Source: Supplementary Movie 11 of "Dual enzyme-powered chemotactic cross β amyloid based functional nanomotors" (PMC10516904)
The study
The authors assemble a short amyloid peptide (Ac-KLVFFAL) into nanotubes, shorten them by probe sonication to about 180–560 nm, coat them with enzymes and track them by time-lapse microscopy. The enzymes are urease (substrate urea) and cytochrome C (CytC, a peroxidase here; substrate pyrogallol). There are no cells.

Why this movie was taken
It is a control in which the short nanotubes carry CytC only, without urease, in a medium containing pyrogallol. The text describes these tests as done in a homogeneous medium, with no gradient, at varied pyrogallol concentrations; the concentration in this movie is not stated. It is a single greyscale panel, apparently transmitted light (probably DIC), with no fluorescent label mentioned. The blue mark near the centre is not explained; it is probably a software-drawn track of one particle. The other specks and rings are not identified. 50 frames; no clock is printed and the frame interval is not given. Scale bar 5 µm.

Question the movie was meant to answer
How do nanotubes carrying only CytC behave over time when its substrate is spread evenly around them?

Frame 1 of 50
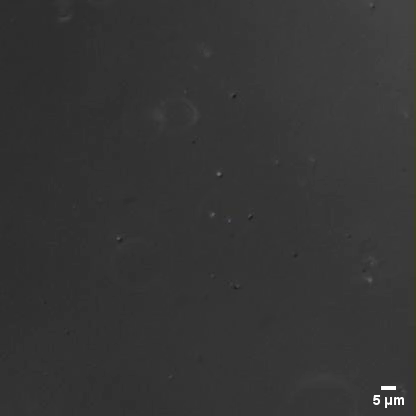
The system is a cell-free mimic of an enzyme-powered swimmer. Short Ac-KLVFFAL peptides stack into β-sheets that build a stiff nanotube, and the tube's surface carries cytochrome C. Its haem iron acts here as a peroxidase and oxidises pyrogallol; the oxidant is not stated, though peroxidases normally use hydrogen peroxide. Turnover around the tube could create local differences in solute that push it, but water molecules also jostle any object this small, and rotation soon randomises its heading. With pyrogallol spread evenly and no urease present, nothing outside the tube should favour one direction. The control therefore asks whether cytochrome C activity alone gives sustained travel, or only Brownian wandering, perhaps somewhat enhanced.

At the start, the particles are sparse and mostly separate, with a few close together, so most have room to move independently. Several appear as compact spots, as expected for tubes of 180–560 nm, which are near or below the resolution limit; their length, orientation and enzyme coat cannot be read. Some spots may be small aggregates, and the broad faint rings are probably out-of-focus material. One particle near the centre seems to be marked for tracking, but a single frame reveals neither motion nor catalysis, so this is the positional baseline.

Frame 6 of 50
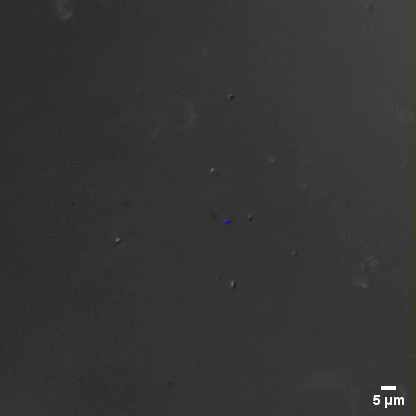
The nanotubes are mostly jiggling near where they started, as expected if thermal collisions keep redirecting them faster than any push from cytochrome C can add up. The marked particle strays less than about 2 µm from its start; its mark covers it, so its exact end point cannot be read. The mark builds up frame by frame into a compact patch under 3 µm wide, which supports reading it as a cumulative track that keeps folding back on itself.

Other particles shift by roughly 0.2–2.5 µm. Many of these shifts lean the same way, so a slight shared drift of fluid or stage is probably added to their individual wandering. Several particles switch between bright and dark or fade, including the marked particle's neighbour, probably because they also diffuse through the focal plane. One particle above the tracked one now has a close companion, but a passing neighbour, early clumping or a tumbling aggregate would look alike.

Catalysis itself remains unseen, and with no frame interval or substrate-free comparison, enhanced diffusion cannot be told from ordinary Brownian motion.

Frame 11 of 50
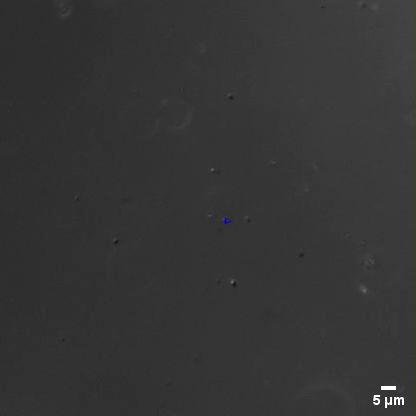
The nanotubes still wander without making headway, as expected if random thermal kicks outweigh any push from cytochrome C. The tracked particle's trace fills in and thickens, but its width of about 2.5 µm hardly grows, so the particle keeps recrossing the same small area.

Its companions now move in different directions: one shifts about 2.5 µm away from the centre in mostly same-way steps, another moves roughly 1.5 µm at right angles to it, and several stay within 1 µm. This weakens the earlier suggestion of a shared drift. The compact, high-contrast particles tend to move least, probably because larger tubes or clumps diffuse more slowly. One short directed-looking run is still compatible with chance.

The tracked particle's neighbour goes from a dark blur to bright, fades, then reappears, which fits bobbing through focus. The close pair above it remains about 2 µm apart or less, although one member fades at times, so loose association is possible but unproven.

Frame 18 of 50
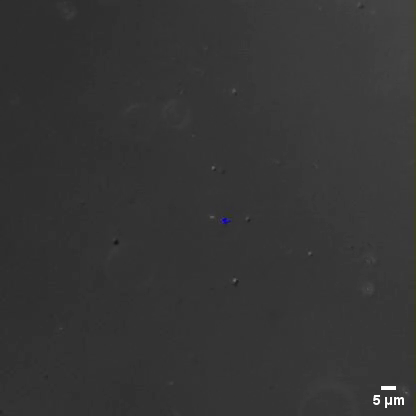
The nanotubes still show no sustained propulsion. The tracked particle's trace extends by only about 0.5 µm, to roughly 3 µm wide, which fits Brownian steps that mostly cancel, with any cytochrome C push too weak or too quickly reoriented to show.

One particle beyond it travels nearly 3 µm outward in a run of mostly same-way steps, while a compact particle on the opposite side moves 1–1.5 µm, returns and ends almost where it began. Most clear displacements lean one way, including those of out-of-focus material, so weak flow or stage drift may add to the wandering, although the tracked trace grows the opposite way.

The returning particle flashes very bright for two frames and then darkens again, probably from brief movement through focus. The compact spot below the tracked particle lengthens, swings its long axis and becomes compact again, as an elongated tube or small clump would when it tumbles; a small dark body lies about 3.5 µm from it for one frame and then fades. The close pair widens from about 2 to 3.5 µm, mainly at the end, which argues against a rigid clump and favours separate neighbours.

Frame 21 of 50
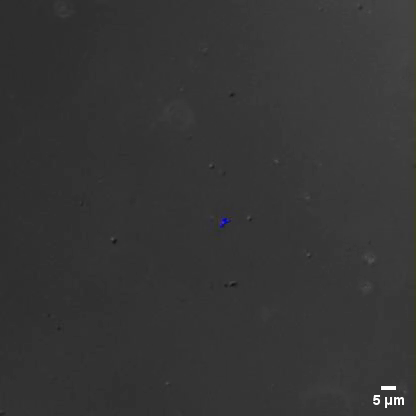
The tracked nanotube makes its clearest excursion so far, but the movement is short and changes heading, so Brownian motion remains the simplest explanation. Its trace barely changes at first, then gains a lobe reaching about 1.5 µm beyond the old patch, roughly opposite its earlier bulge. If cytochrome C adds any push, the heading probably changes too quickly for it to build into a run.

Other particles shift by about 0.5–1.5 µm. Most lean toward one side, but the companion across from the fading neighbour moves the other way and the sideways components differ, so any shared flow is weak beside individual wandering.

The close pair separates further, from about 3.3 to 4.5 µm, strengthening the case for independent neighbours. Below the tracked particle, a compact spot becomes elongated and a second dark body lies about 2.5 µm away; a passing particle, early association or a tumbling aggregate would all fit. The repeated bright–dark switching still suggests movement through focus and does not report catalysis.

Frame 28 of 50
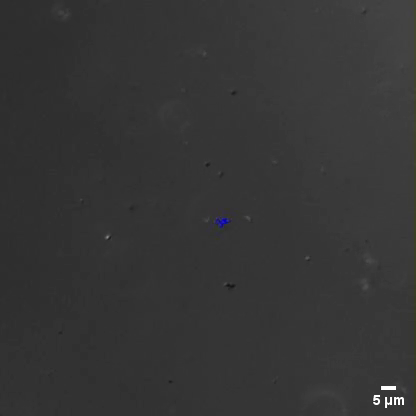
The tracked nanotube keeps wandering. After its earlier excursion it changes heading again, adding a separate lobe about 1.3 µm beyond the old patch and bringing its trace to nearly 5 µm across. Slow spreading by irregular turns fits rotational reorientation and thermal kicks, without cytochrome C producing a sustained run.

Its neighbour on that side and a more distant compact particle also move outward, by about 1.5 and 2.3 µm. Others nearer the field's edges shift differently, so uniform flow is unlikely to explain everything, though weak local flow remains possible. The upper pair narrows slightly, then widens to about 5.5 µm, as independent walkers can.

Below the tracked particle, the two dark bodies come into apparent contact and stay together while their shared axis tilts, with little net travel. This favours adhesion or a tumbling aggregate over a brief pass, perhaps because amyloid surfaces are sticky, although overlap in depth is not excluded. A newly visible spot has probably diffused into focus.

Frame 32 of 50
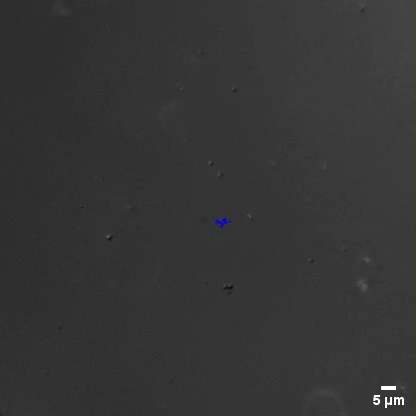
The tracked nanotube makes little new ground, so its latest excursion does not become a run. Its trace fills in mainly around that newest lobe and extends it by less than about 0.5 µm, then holds its outline, as expected when thermal kicks and reorientation keep a walker within a small area; any cytochrome C push stays hidden within this.

Other particles shift about 0.5–1.6 µm without one common direction. The compact particle that had been moving outward on the neighbour's side stops and ends about 0.6 µm back toward the centre, so that run did not persist. The particle that travelled outward on the opposite side gains another 1.6 µm in a few uneven steps, while the neighbour drifts about 0.9 µm the other way. The upper pair narrows to about 5 µm as one member moves sideways, consistent with independent walkers.

The lower two bodies stay joined while their axis tilts and then levels, strengthening the case for an adhered, tumbling clump, and a third, smaller dark spot now sits just below them, perhaps another attached tube or a passing one. The tracked particle's neighbour brightens, fades and turns dark, and a broad faint ring develops near the compact particle, both probably from movement in depth.

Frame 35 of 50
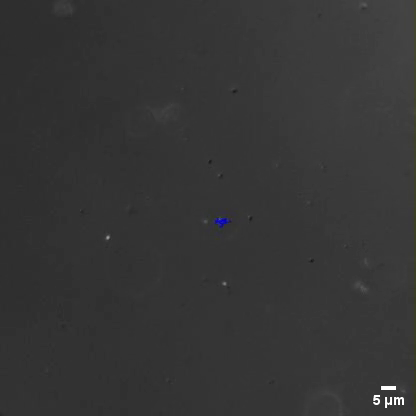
The tracked nanotube is going back over ground it has already covered. A small bright body, probably the nanotube itself, shows in the notch on the trace's upper edge, while the trace's outer limits stay almost the same, about 5 µm across. That fits Brownian steps that cancel, and any cytochrome C push still builds no outward run.

The other particles move mainly in depth. The compact particle on one side of the field shifts only about 0.5 µm but passes steadily from dark to bright. The tracked particle's neighbour also brightens, while the companion opposite darkens. These opposite changes argue against a common focus shift and favour separate vertical wandering, perhaps with tumbling. Sideways shifts remain small, up to about 1.5 µm, and the upper pair widens to about 5.6 µm.

In the lower pair, one body turns bright while its partner fades to a weak dark remnant. A stuck clump tilting out of the focal plane would do this, but so would separation, so the earlier case for firm adhesion is now less certain.

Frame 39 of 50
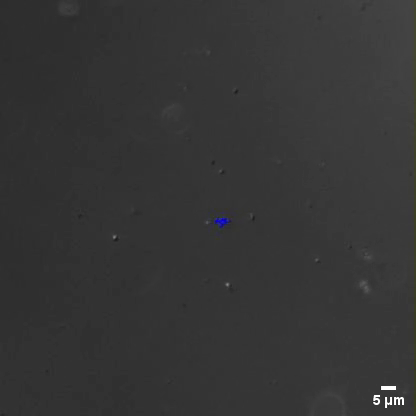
The tracked nanotube still gains no ground. Its trace stays about 5 µm across with an almost unchanged outline, so it is probably retracing its path, with any cytochrome C push too weak or too quickly reoriented to show.

Many other particles, including the broad out-of-focus ones, shift about 1-2.5 µm toward the same side, mostly in the last two steps. Such common timing in objects of different size and depth points to brief fluid or stage drift, not self-propulsion. Individual wandering persists within it: one small particle moves slightly the opposite way, and the upper pair narrows to about 4 µm, as independent walkers can. The tracked particle does not visibly follow the drift; opposing Brownian steps could hide it.

The companion opposite the fading neighbour becomes elongated and half bright, half dark, suggesting tumbling or two touching bodies. The lower bright body travels with a dark edge beside it, fitting an adhered clump, but DIC shading of one particle would look similar.

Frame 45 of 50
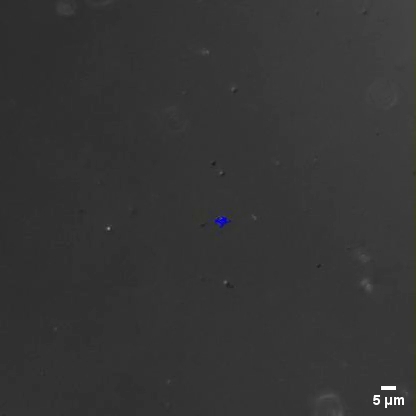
The tracked nanotube stays local while another particle makes one of the longest runs so far. The tracked trace fills in and extends only about 0.5 µm along one edge, where a small bright–dark body, probably the nanotube itself, shows at times. This still fits Brownian retracing.

The bright compact particle on the fading neighbour's side moves nearly 4 µm outward, slowly at first and then in three larger steps with a steady heading. Chance, local flow or a brief push from cytochrome C could each explain this, and one run cannot separate them. The upper pair and several out-of-focus bodies hardly move overall, so field-wide drift is a poor explanation. The upper pair widens to about 5 µm, then returns near 4.4 µm.

The neighbour repeatedly switches between bright and dark while moving nearly 2 µm, fitting movement through focus or tumbling. Below, a distinct dark body reappears beside the bright one and shifts around it, favouring a tumbling clump over DIC shading alone.

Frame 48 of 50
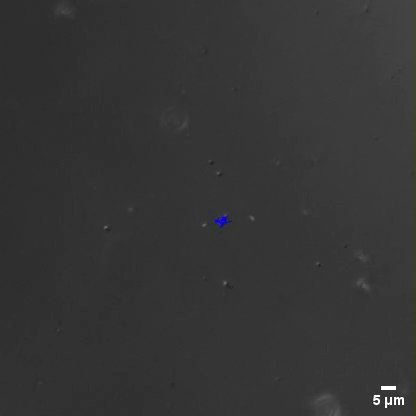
The tracked nanotube is again moving over its old path. A small bright body on the trace's upper edge, probably the nanotube, shifts by roughly 2 µm from one end of that edge to the other, yet the trace stays about 5 µm across and gains less than about 0.5 µm. That fits Brownian retracing, with any cytochrome C push still unresolved.

The compact particle's recent outward run has stopped. It moves only about 0.6 µm in total, back slightly and then outward, so the run did not persist as steady propulsion would; a lucky series of thermal steps or passing local flow now looks likelier, though a brief push is not excluded. Several other bodies shift about 1 µm the same way, while the fading neighbour moves slightly the opposite way, so drift is again weak and partial.

The lower clump's dark partner disappears once and returns at nearly the same place, favouring lasting contact with tilting in depth. The upper pair stays about 4.5 µm apart.

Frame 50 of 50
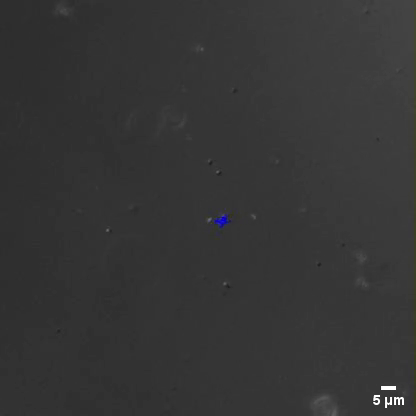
The tracked nanotube finishes the movie within a few micrometres of where it began. Its trace adds no more than about 0.5 µm, at the upper edge, where a bright body probably marking the nanotube lies roughly 3 µm from the starting point, and it stays about 5 µm across. This control therefore shows no sustained travel by the tracked nanotube: uniform pyrogallol offers no preferred heading, and any cytochrome C push does not add up to a run, probably because thermal kicks and reorientation outweigh it. A modest rise in diffusion could still be present, since the movie has no frame interval or substrate-free comparison.

One flanking particle moves about 2.4 µm toward the trace in two similar steps, while its opposite counterpart shifts only about 0.7 µm. Two same-way steps are easily chance and do not show attraction. The upper pair stays about 4.5 µm apart. Several particles change contrast separately and a second broad, faint ring comes into view, probably from movement in depth. The lower clump's dark partner shrinks to a dark edge beside the bright body, while a separate faint dark spot lies about 3.5 µm below it; a tilting clump with a passing neighbour fits, though separation is not excluded.

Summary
The system is a cell-free mimic of an enzyme-powered swimmer. Ac-KLVFFAL peptides form nanotubes carrying cytochrome C, whose haem can oxidise pyrogallol. Turnover might push a tube, but collisions with water also move it and keep changing its heading. Uniform substrate provides no external direction.

Times are frame numbers because the interval is unknown. The tracked nanotube starts as an isolated spot (frame 1) and repeatedly folds its path into a patch about 3 µm wide by frame 18. It makes short excursions in changing directions around frames 21 and 28, then retraces an area about 5 µm across from frame 32 to 50, adding only a small upper lobe late. It ends roughly 3 µm from its start.

Other particles wander separately, with weak or partial drift added, most obviously near frame 39, when all the clear particles shift toward one side. Independent bright-dark changes suggest movement in depth or tumbling. Another particle's run of nearly 4 µm (frames 39–45) stops by frame 48. Catalysis itself is never visible.

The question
The tracked nanotube wanders locally without sustained travel. Its trace grows from about 3 µm (frame 18) to 5 µm (frame 32), then keeps nearly the same outline at frame 39 and gains only a small lobe by frame 50. The other clear particles show no detectable persistence either: successive steps are almost uncorrelated, and for most of them mean squared displacement rises about in proportion to time or more slowly. This fits Brownian motion, with any cytochrome C push too weak or too quickly reoriented to accumulate.

The movie answers the question partly. It shows the lack of persistence clearly, but cannot show whether catalysis modestly raises diffusion, because it has no frame interval, substrate-free comparison or visible readout of enzyme activity. In the same paper's 50-frame movies, a nanomotor without urea leaves a similar trace, about 3 by 6 µm (Movie 1), whereas traces in 50 mM urea stretch to about 17–20 µm (Movie 3). That suggests cytochrome C does not drive travel as urease does, provided the frame intervals match, which is not stated. The trace also hides most of the particle's individual positions.

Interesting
Mobility differs widely. One particle to the tracked one's lower right, visible throughout, nets about 8 µm outward by frame 50, while nearby out-of-focus material shifts a few micrometres the other way; a compact upper particle stays within about 2.5 µm of its start. The long traveller's successive steps are uncorrelated, so chance steps plus weak local flow are more likely than self-propulsion; size, surface adhesion or unequal enzyme loading could also contribute. I am fairly sure of the difference, not its cause. Tracking many size-sorted tubes with labelled enzyme, with and without pyrogallol, would test it.

Two lower bodies touch by frame 22 and probably remain together, with one partner fading and returning later; a third small body sits beside them around frames 30–33. Sticky amyloid surfaces might join them; confidence is moderate. Two-colour tubes followed in three dimensions, with added salt or a blocking protein, would test adhesion.

Particles switch bright and dark independently, probably by tumbling or changing depth; confidence is moderate. Fast polarised or three-dimensional imaging could separate these and measure how quickly heading is lost.

